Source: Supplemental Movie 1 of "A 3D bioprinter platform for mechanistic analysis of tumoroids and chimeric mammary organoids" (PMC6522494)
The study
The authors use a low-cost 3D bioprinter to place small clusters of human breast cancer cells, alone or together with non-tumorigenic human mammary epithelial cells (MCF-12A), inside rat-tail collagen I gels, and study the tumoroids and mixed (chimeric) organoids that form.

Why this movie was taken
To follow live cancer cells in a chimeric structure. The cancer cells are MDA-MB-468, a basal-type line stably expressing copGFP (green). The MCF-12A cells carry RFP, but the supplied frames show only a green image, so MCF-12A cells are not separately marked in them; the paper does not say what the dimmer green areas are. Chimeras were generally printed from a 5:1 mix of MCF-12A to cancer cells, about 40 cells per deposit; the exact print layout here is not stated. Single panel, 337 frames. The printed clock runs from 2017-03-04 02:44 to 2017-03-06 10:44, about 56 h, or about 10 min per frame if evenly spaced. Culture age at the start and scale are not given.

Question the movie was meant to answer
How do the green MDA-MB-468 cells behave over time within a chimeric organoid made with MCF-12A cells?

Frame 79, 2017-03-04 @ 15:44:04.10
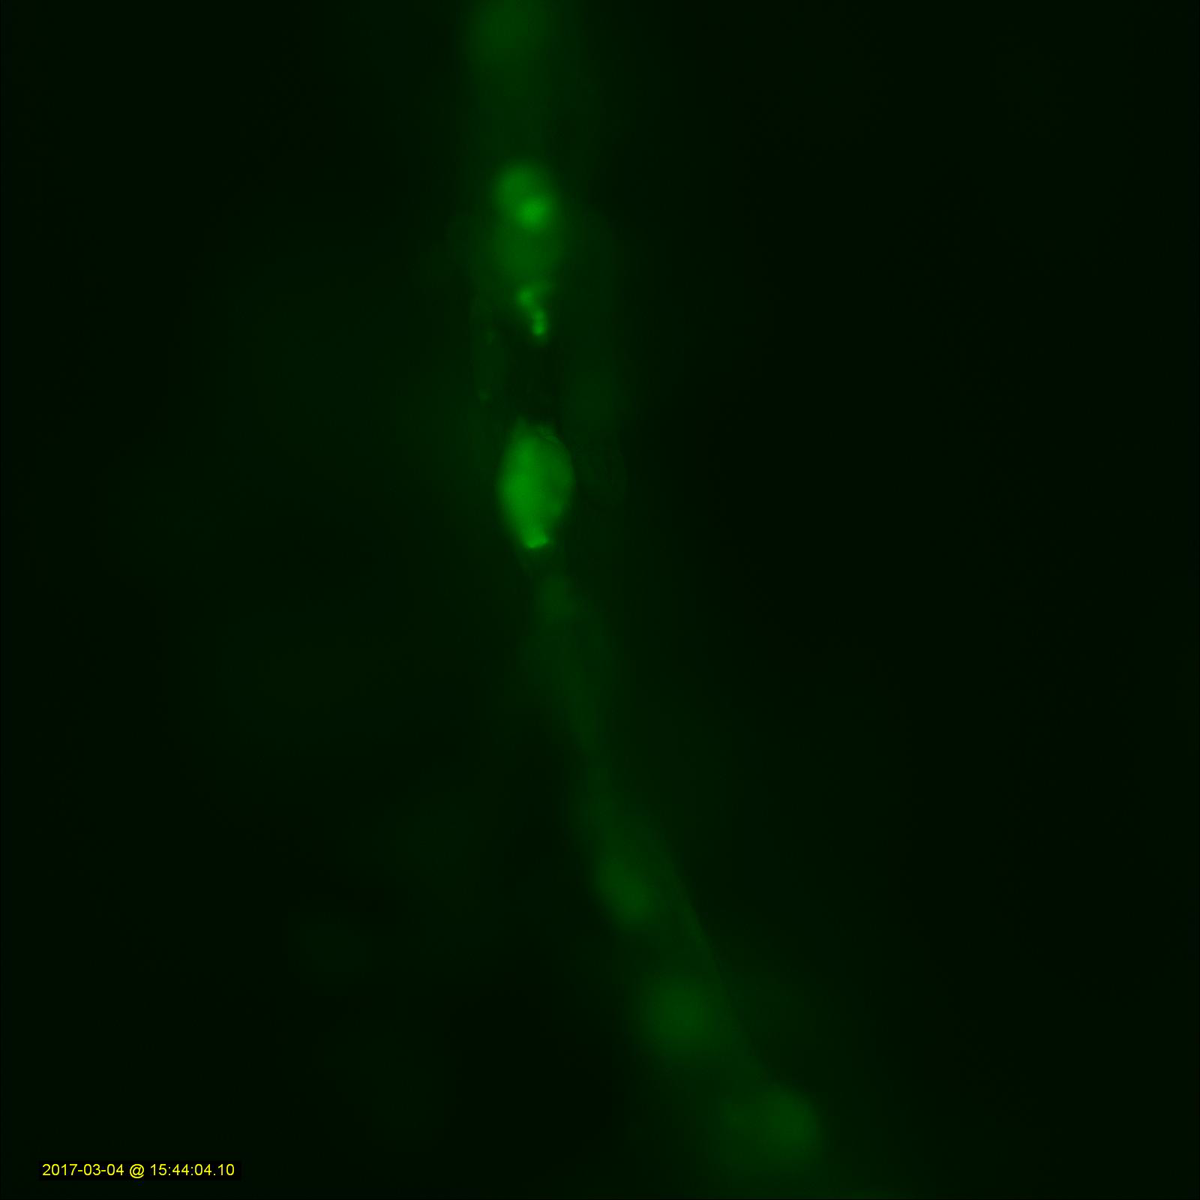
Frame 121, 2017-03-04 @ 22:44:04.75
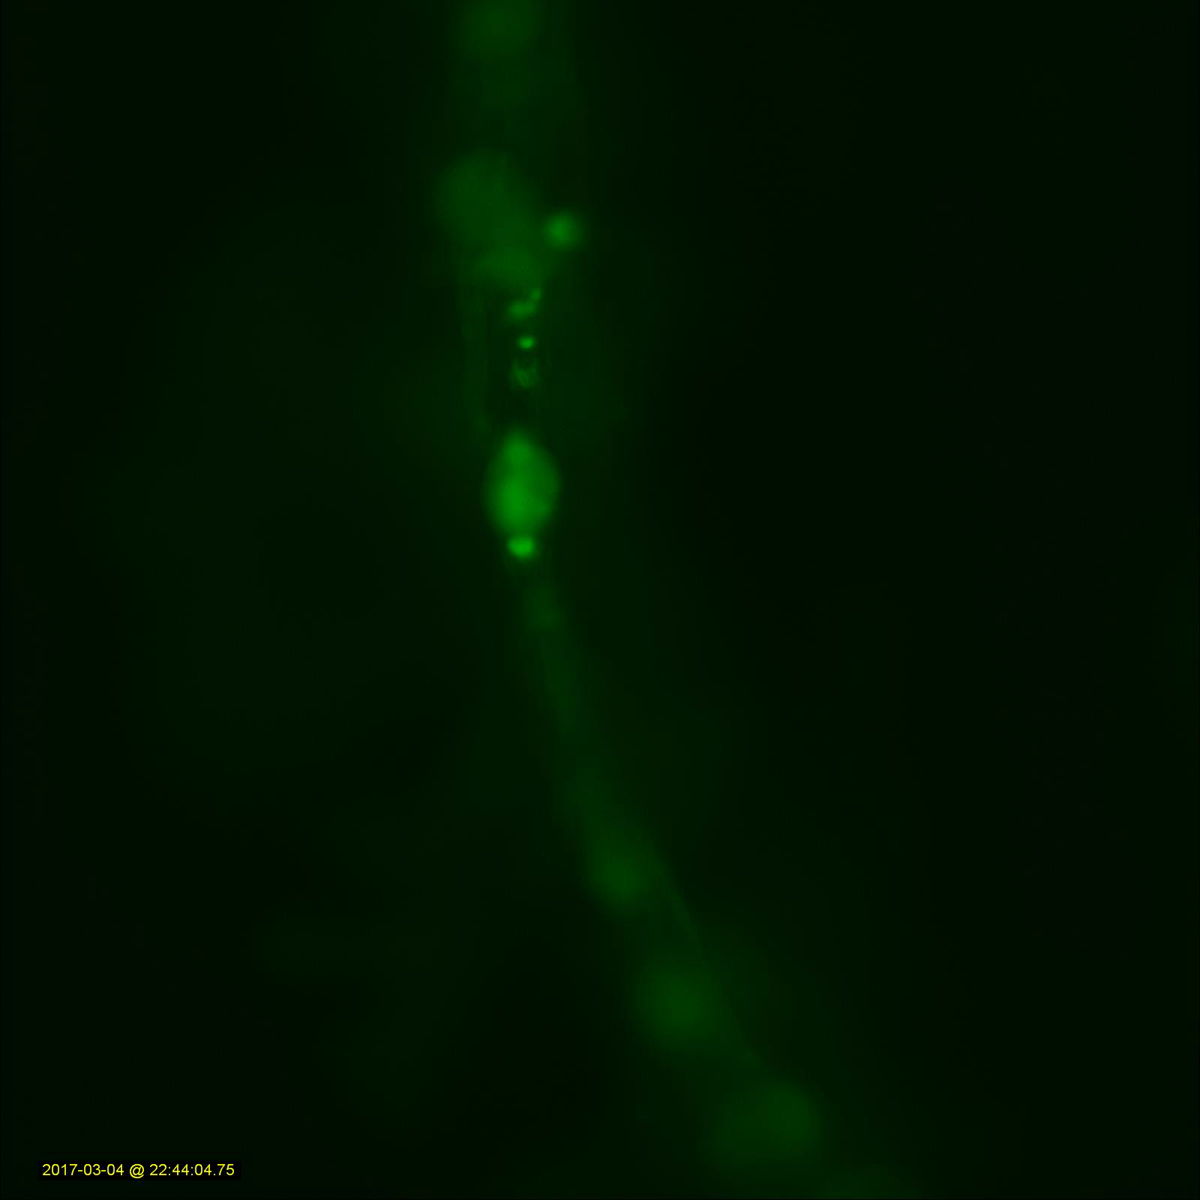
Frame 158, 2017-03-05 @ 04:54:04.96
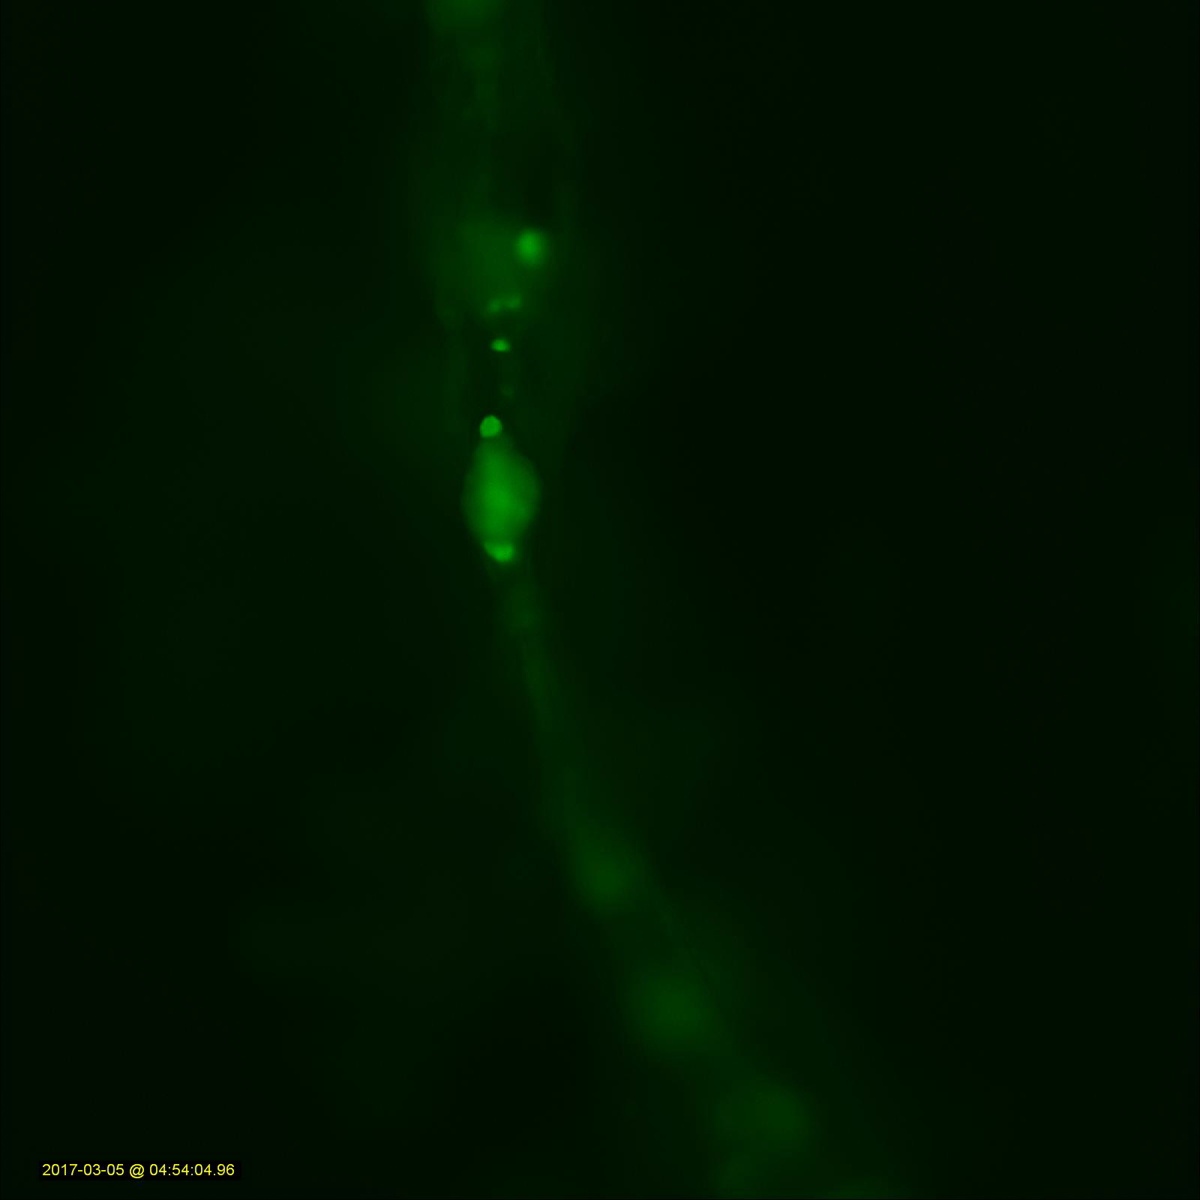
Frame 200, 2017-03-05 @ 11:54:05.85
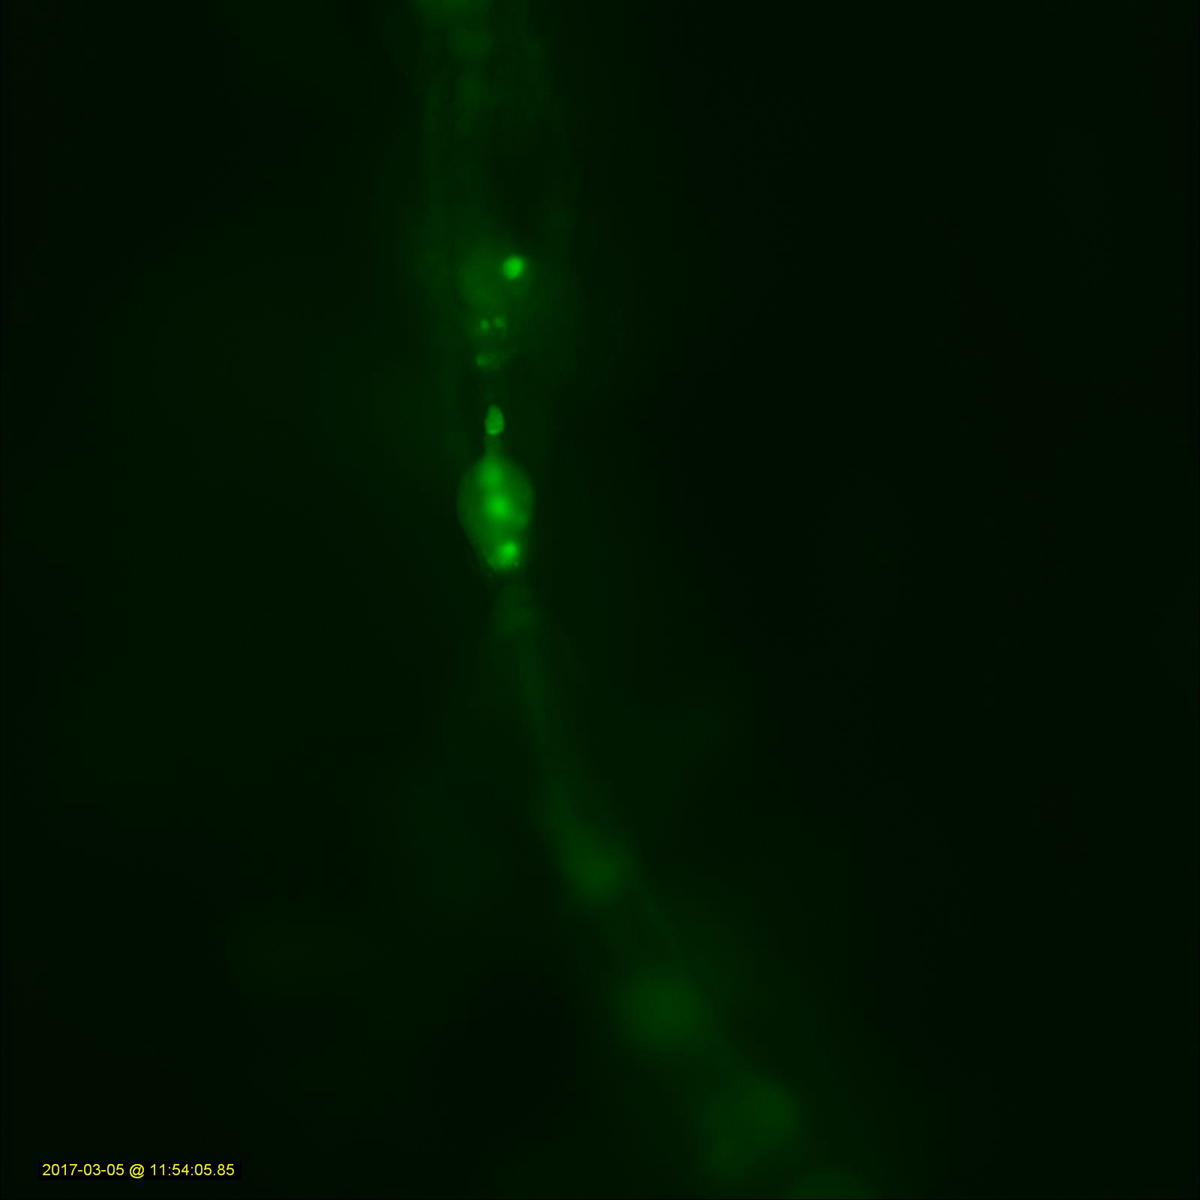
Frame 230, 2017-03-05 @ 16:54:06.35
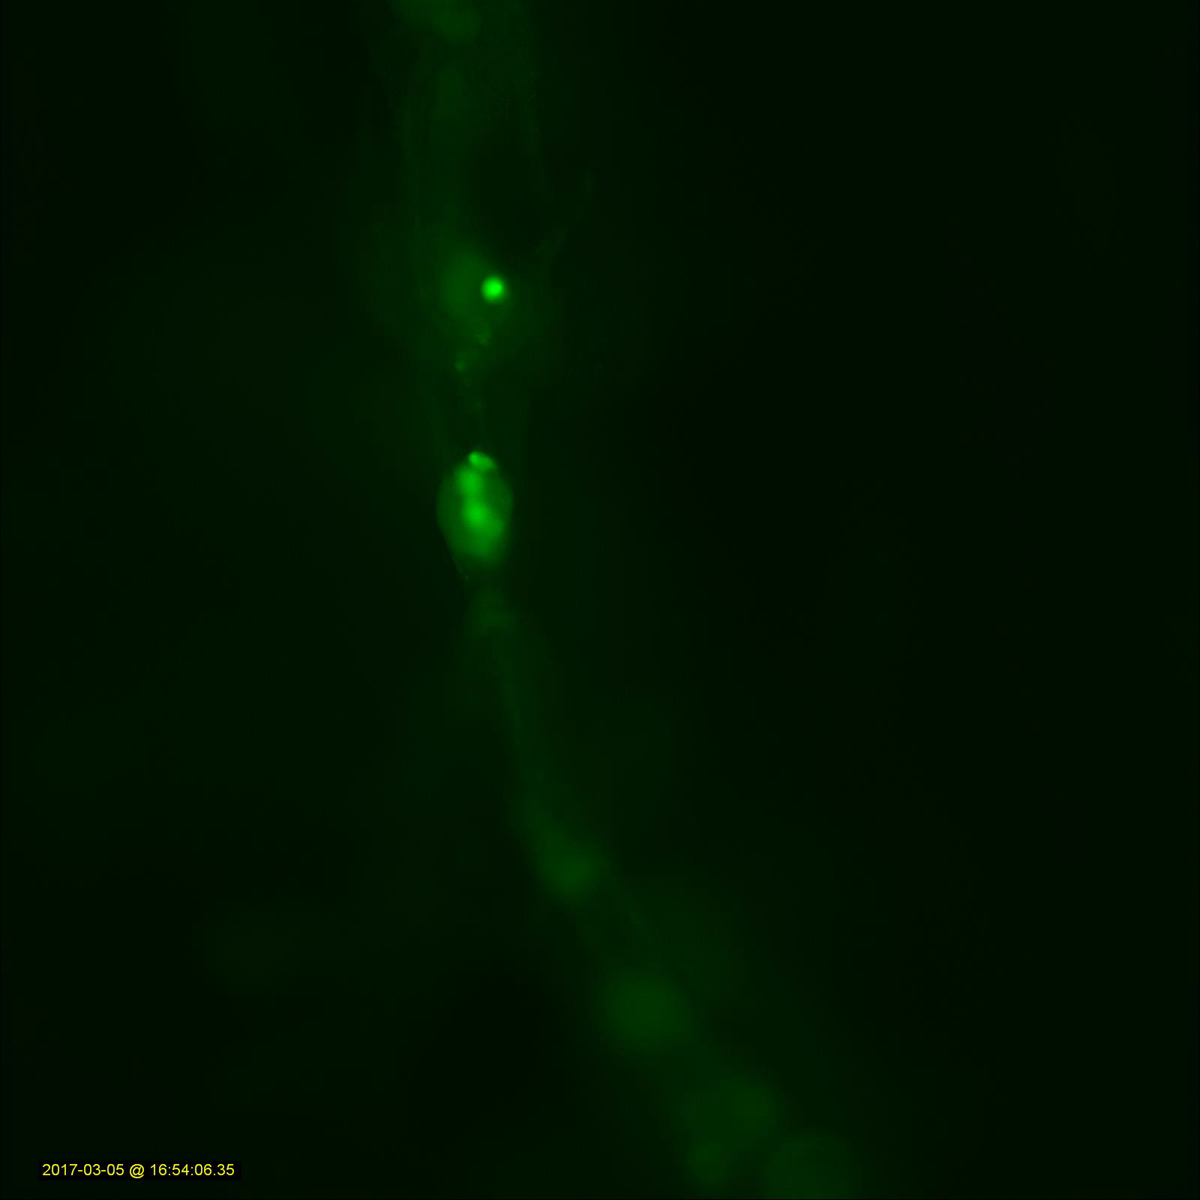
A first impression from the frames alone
The excursions run along the midline of a dark corridor, which could be a lumen. Frames: between the cluster and the row lies a dark central space with faint elongated material along its sides. The travelling body and the tiny bodies mostly lie near its axis. Inference: if unlabelled MCF-12A cells form a tube, the bright cells may be inside a lumen-like channel, which would help explain local travel, return, lingering debris and absence of invasion. Mammary epithelial cells can form duct-like structures in collagen (established). The dark space could equally be filled by MCF-12A cells or collagen that give no signal in this channel.

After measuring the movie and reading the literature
Cancer cells move through a dim, unproven channel
In one cord of normal and cancer cells, bright bodies leave or rejoin a cancer-cell cluster through a dim gap, mostly near its middle but once sweeping right across it, and one green image cannot show whether the gap is hollow.

What could not be tested comes first: there is no RFP, depth, polarity or dye information for this chimera, so the movie cannot show whether the dim gap is a lumen. Everything below concerns one gap in one movie.

The gap is real. In frames 63-91 its flanks stand at 33-46 grey levels and its floor at 26-31, against noise of about 0.4. It is dark only relative to its flanks; it is brighter than the areas beside the cord, as out-of-focus light would give (inferred).

I counted four movement events of bright bodies. Three stay within about 10 pixels of the axis: a rejoining body (frames 1-31), an out-and-back trip (about 184-226) and a late emergence (from about 272). This supports the first reader's midline description and goes against my earlier emphasis. One event does not fit: in frames 82-161 a body leaves at the right flank (+28 pixels), crosses the gap and returns on the left (-17 to -19). Its distance from the left flank shrinks accordingly, so it is not drift. In that single event the body's area roughly doubles, it becomes streaked, then rounds up. I infer a spread, attached cell; integrated signal also rises, so focus may contribute, and the largest areas include a fragment.

Three measurements argue against a simple stable tube. The right flank is a lobe whose free end advances about 60 pixels relative to the cluster by frame 49. By frames 189-217 there is no inner right edge at mid-gap. From about frame 150 a dim strand lies on the axis, which could itself explain near-axial travel.

Three points favour a lumen. Bodies are mostly axial. The same laboratory reports lumens in 21-day MCF-12A prints. Fig. 3f shows RFP-dim holes in a day-7 chimera. Against it, MCF-12A in collagen also makes solid ducts, Fig. 4b shows an MDA-MB-468 cell in an apparently solid cord, and the authors did not see these cells lining lumens. Movie 2 has dark pockets but no noticed traveller.

The paper already states that tumour cells migrate inside the organoids, and reversing motion along mammary branches is published for normal cells. All five figures and the supplement were opened; none shows this gap.

My estimate: movement within a remodelling cord with a locally dim interior, about 60%; lumen or cleft, about 27%; collagen or out-of-plane geometry, about 10%; artefact, under 3%. What is left as new is small: measured paths through one dim gap.

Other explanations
(A) True lumen or cleft with cancer cells inside or on its wall, about 27%. For: near-axial position in 3 of 4 events; same-lab MCF-12A prints have contiguous lumens at 21 days; RFP-dim holes in the day-7 chimera of Fig. 3f with green cells nearby; gap and cluster have similar widths. Against: changing right border, axial strand, no z, RFP or polarity data.
(B) Collagen between parallel strands, or bodies above or below the cord, about 10%. For: streaks and thin lateral lines. Against: cord looks continuous at high gain; not excluded by one plane.
(C) Noise, display or compression, under 3%. The dip far exceeds the noise and lasts over 100 frames, though faint blockiness is visible.

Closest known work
Nearest: PMC6522494 (opened), same movie: migration inside organoids is stated; MDA-MB-468 not seen lining lumens. Left as new: only the measured paths (3 near-axial events, 1 sweep) in one dim gap; luminal transit is neither reported nor proven.
PMC6180647 (opened, keyword passages): same printer, MCF-12A alone; some contiguous duct-like structures with large lumens at 21 days; neighbouring prints intermingle. No cancer cells in the passages read.
PMC5859508 (opened, keyword passages): MCF-12A in rat-tail collagen makes solid and lumenised ducts, so a cord alone does not decide.
PMC10903482 (opened, keyword passages): back-and-forth migration along primary mammary organoid branches, mean turnaround 108 min. Same: confined, reversing. Different: collective, normal cells, faster.
PMC8115695: abstract opening only, not opened; collective back-and-forth motion in branches.

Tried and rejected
My first draft said excursions are not on the midline; counting all events reversed this: 3 of 4 are near-axial. Its lobe advance of 65-70 px was not drift-corrected; relative to the cluster it is about 60 px. Blob detection also picked up left-flank spots (medians -35 to -44 px, frames 1-90), so only strong blobs and dedicated tracks are used. The left-wall sharpness test was contaminated by bright bodies and is discarded. The right-edge finder sometimes locked onto bodies. Left-ridge distances around frames 136-144 are unreliable, being near the search limit. Lobe tip unreliable after about frame 90. Identity through frames 124-140 rests on visual continuity beside a faint fragment. Searches for cancer cells moving inside mammary lumens returned nothing closer.

